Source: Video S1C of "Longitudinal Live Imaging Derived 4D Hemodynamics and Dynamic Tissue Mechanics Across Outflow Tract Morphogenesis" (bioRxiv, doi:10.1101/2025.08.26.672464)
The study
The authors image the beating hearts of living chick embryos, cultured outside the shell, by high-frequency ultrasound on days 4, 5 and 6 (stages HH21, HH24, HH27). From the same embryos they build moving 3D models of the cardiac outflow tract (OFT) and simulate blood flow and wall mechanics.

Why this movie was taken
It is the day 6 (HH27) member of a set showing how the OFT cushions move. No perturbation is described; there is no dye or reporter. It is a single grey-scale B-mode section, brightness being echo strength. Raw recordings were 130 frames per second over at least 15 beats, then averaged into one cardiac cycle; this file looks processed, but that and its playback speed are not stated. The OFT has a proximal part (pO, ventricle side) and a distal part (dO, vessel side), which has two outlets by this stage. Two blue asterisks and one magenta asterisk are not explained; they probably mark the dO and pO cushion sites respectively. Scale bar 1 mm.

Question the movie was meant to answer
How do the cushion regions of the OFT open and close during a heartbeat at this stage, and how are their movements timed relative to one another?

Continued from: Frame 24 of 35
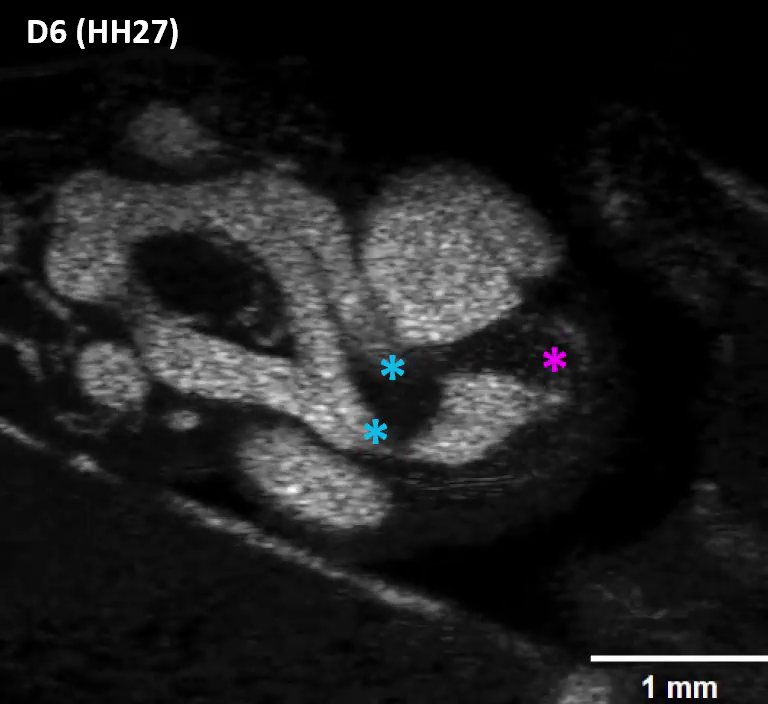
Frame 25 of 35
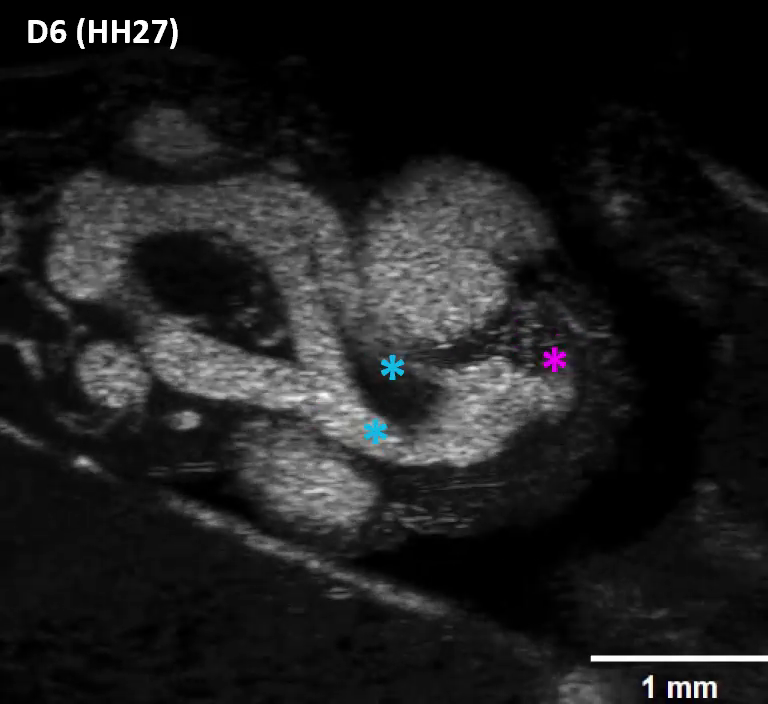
The distal outflow tract has reopened and the proximal site has widened too, while the atria are still full, so both ends are open before ejection. Where only a faint strand ran along the outer wall, blood now joins artery to outflow pocket in a clear band, so the seal did give way at its weakest-looking point. The cushion shrinks to a smaller wedge between the distal marks. A thin bright patch also appears beside the upper mark, so that outlet may be opening in the same step, more narrowly.

The pocket enlarges by about a third as it joins the artery, and its tip, already lengthening while the distal end was shut, swells into a blunt end about 0.3 mm deep just below the proximal mark. This strengthens the idea that a relaxing wall admits blood, some perhaps arterial, rather than trapped blood simply leaving, though inflow from the ventricle or out of plane could contribute.

Speckle spreads above the proximal mark, possibly early blood in trabecular spaces, but neither presumed atrium has clearly shrunk. No branching path into the ventricle is visible yet. The image falls slightly later in the beat than the reopening frame of the last pass.

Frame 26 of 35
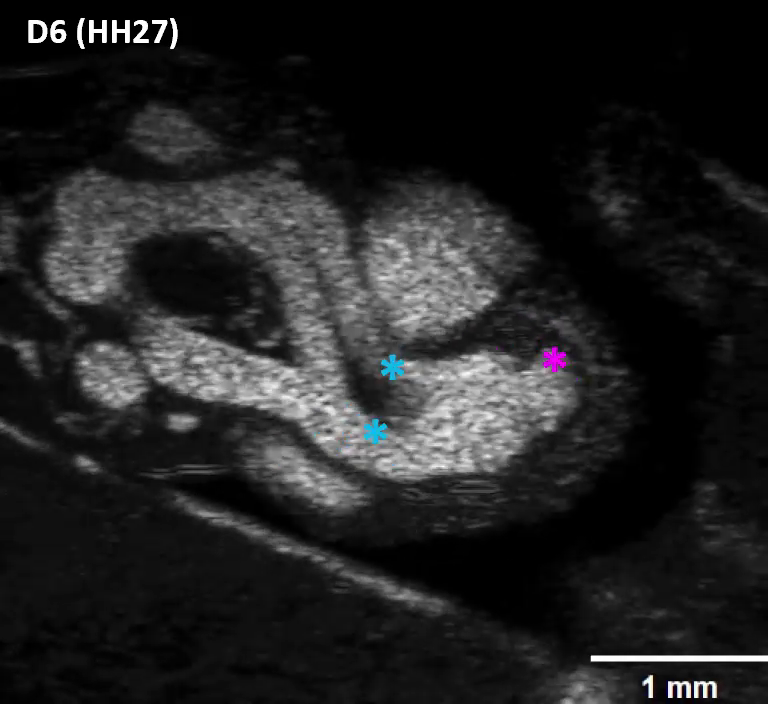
The ventricle has filled and begun a strong ejection, swelling the outflow tract and pushing its cushions apart. The pocket has become a broad pool that reaches the proximal mark with a wide, blunt end, while the dark layer beneath it thins. Stretching of the wall and flattening of the soft cushions probably let the tract store part of the stroke. The closest earlier match is the swelling five file frames ago, with proximal and distal ends both open.

The distal cushion thins to a narrow wedge. Blood passes the lower mark in a wider band, about 0.3 mm, and meets the fainter channel at the upper mark, so both outlets are probably open. The wedge dividing them fits a forming septum.

Both presumed atria are smaller, the upper by about a third and the lower by half, and only faint speckle remains around the proximal mark. They have probably emptied, with the ventricle passing that blood on. The fully emptied atria and the branching proximal inlet seen one pass earlier are not shown now, so that moment probably fell between frames.

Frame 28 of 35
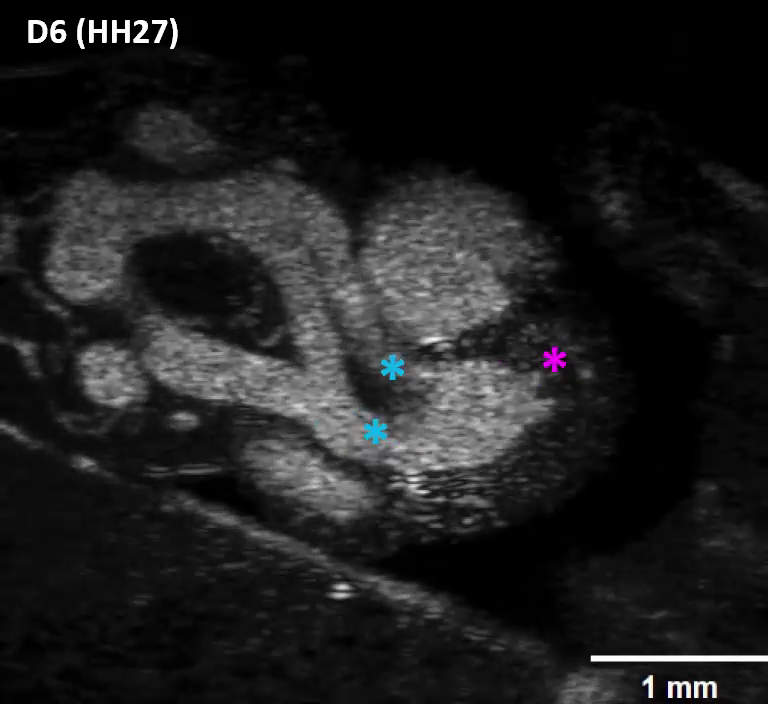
The proximal outflow tract is narrowing behind the ejected blood while the distal tract remains open, so the heart has probably moved from strong into late ejection. The pool's broad, blunt end, which reached the proximal mark and slightly past it, tapers and draws back roughly 0.1 mm toward the arteries, and dark tissue now surrounds that mark. Contracting myocardium probably presses the proximal cushions inward there, though a lumen could persist out of plane.

Distally, the wedge is only slightly broader. Blood still passes the lower mark in a wide band, and the fainter channel still reaches the upper mark, where its junction with the pool is harder to trace. The proximal-before-distal step recurs six file frames after the last one, but because one averaged beat appears to be replayed this does not exclude a shift of the section that happens every beat.

Both presumed atria enlarge while the ventricular tissue stays mostly dark. Atrial filling therefore overlaps late ejection.

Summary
The day-6 outflow tract acts as a muscular, cushion-lined valve and probably a short-term reservoir. The file holds one image over frames 1–9, runs through roughly three passes of the beat, and holds again from frame 28. In each pass the proximal end narrows while the distal tract is still open (frames 10, 15, 22, 28). The distal cushions then close (frames 11, 17, 23), leaving a blood pocket upstream and filled arteries. While they bulge as a plug about 0.4 mm across, the proximal tip of the pocket lengthens and thickens (frames 12, 18, 24). The distal path then reopens while the presumed atria are still full (frames 13, 19, 25). As they empty, blood nearly connects ventricle to artery (frames 14, 20). Ejection swells the tract and thins the cushions (frames 21, 26).

A pass takes about six file frames; real times are unknown. At matching phases the speckle in moving blood recurs, almost exactly in frames 14 and 20 and in 15 and 22, so one averaged beat appears to be looped. The repeats are not independent support. Chamber identities and flow direction remain inferred.

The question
The movie answers this largely for order, not for timing. The two sites move out of step in both directions: proximal closing, distal closing, proximal opening, distal opening. The authors report this same order. The proximal site is shut at frame 22 with the distal tract open; both are shut at frame 23; the proximal tip advances at frame 24 with the distal seal intact; both are open at frame 25. The two distal outlets close in the same step. On reopening the lower path is clear and the upper one faint, which is compatible with the simultaneous opening the authors report but does not prove it here.

Distal opening and closing are clear. Proximal opening is subtler: it starts as a lengthening tip and becomes a broad inlet only at frames 14 and 20. One moving section and unknown playback timing prevent measured delays or firm cardiac phases.

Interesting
First, the distal tract reopens before the atria visibly empty, and its blood pocket enlarges (frames 18–19, 24–25). Wall relaxation may admit some arterial blood, making the distal seal briefly leaky. I am moderately sure of the order, but unsure of the flow. Doppler at both cushion sites, with synchronized 3D imaging, would test it.

Second, the proximal end begins to part while the distal seal holds (frames 12, 18, 24). Relaxing proximal myocardium, ventricular suction or displacement by the bulging distal cushions could each do this; some blood might then return to the ventricle. I am fairly sure of the lengthening in section, less sure that the lumen opens to the ventricle. Doppler at the proximal site during early relaxation would test it.

Third, the distal cushion changes from a narrow wedge during ejection to a rounded plug bulging toward the ventricle (frames 21–24). Soft matrix may deform under pressure to seal the lumen. I am fairly sure of the shape change in section, less sure of its cause. 3D strain mapping, stiffness measurements and local hyaluronidase would test it.

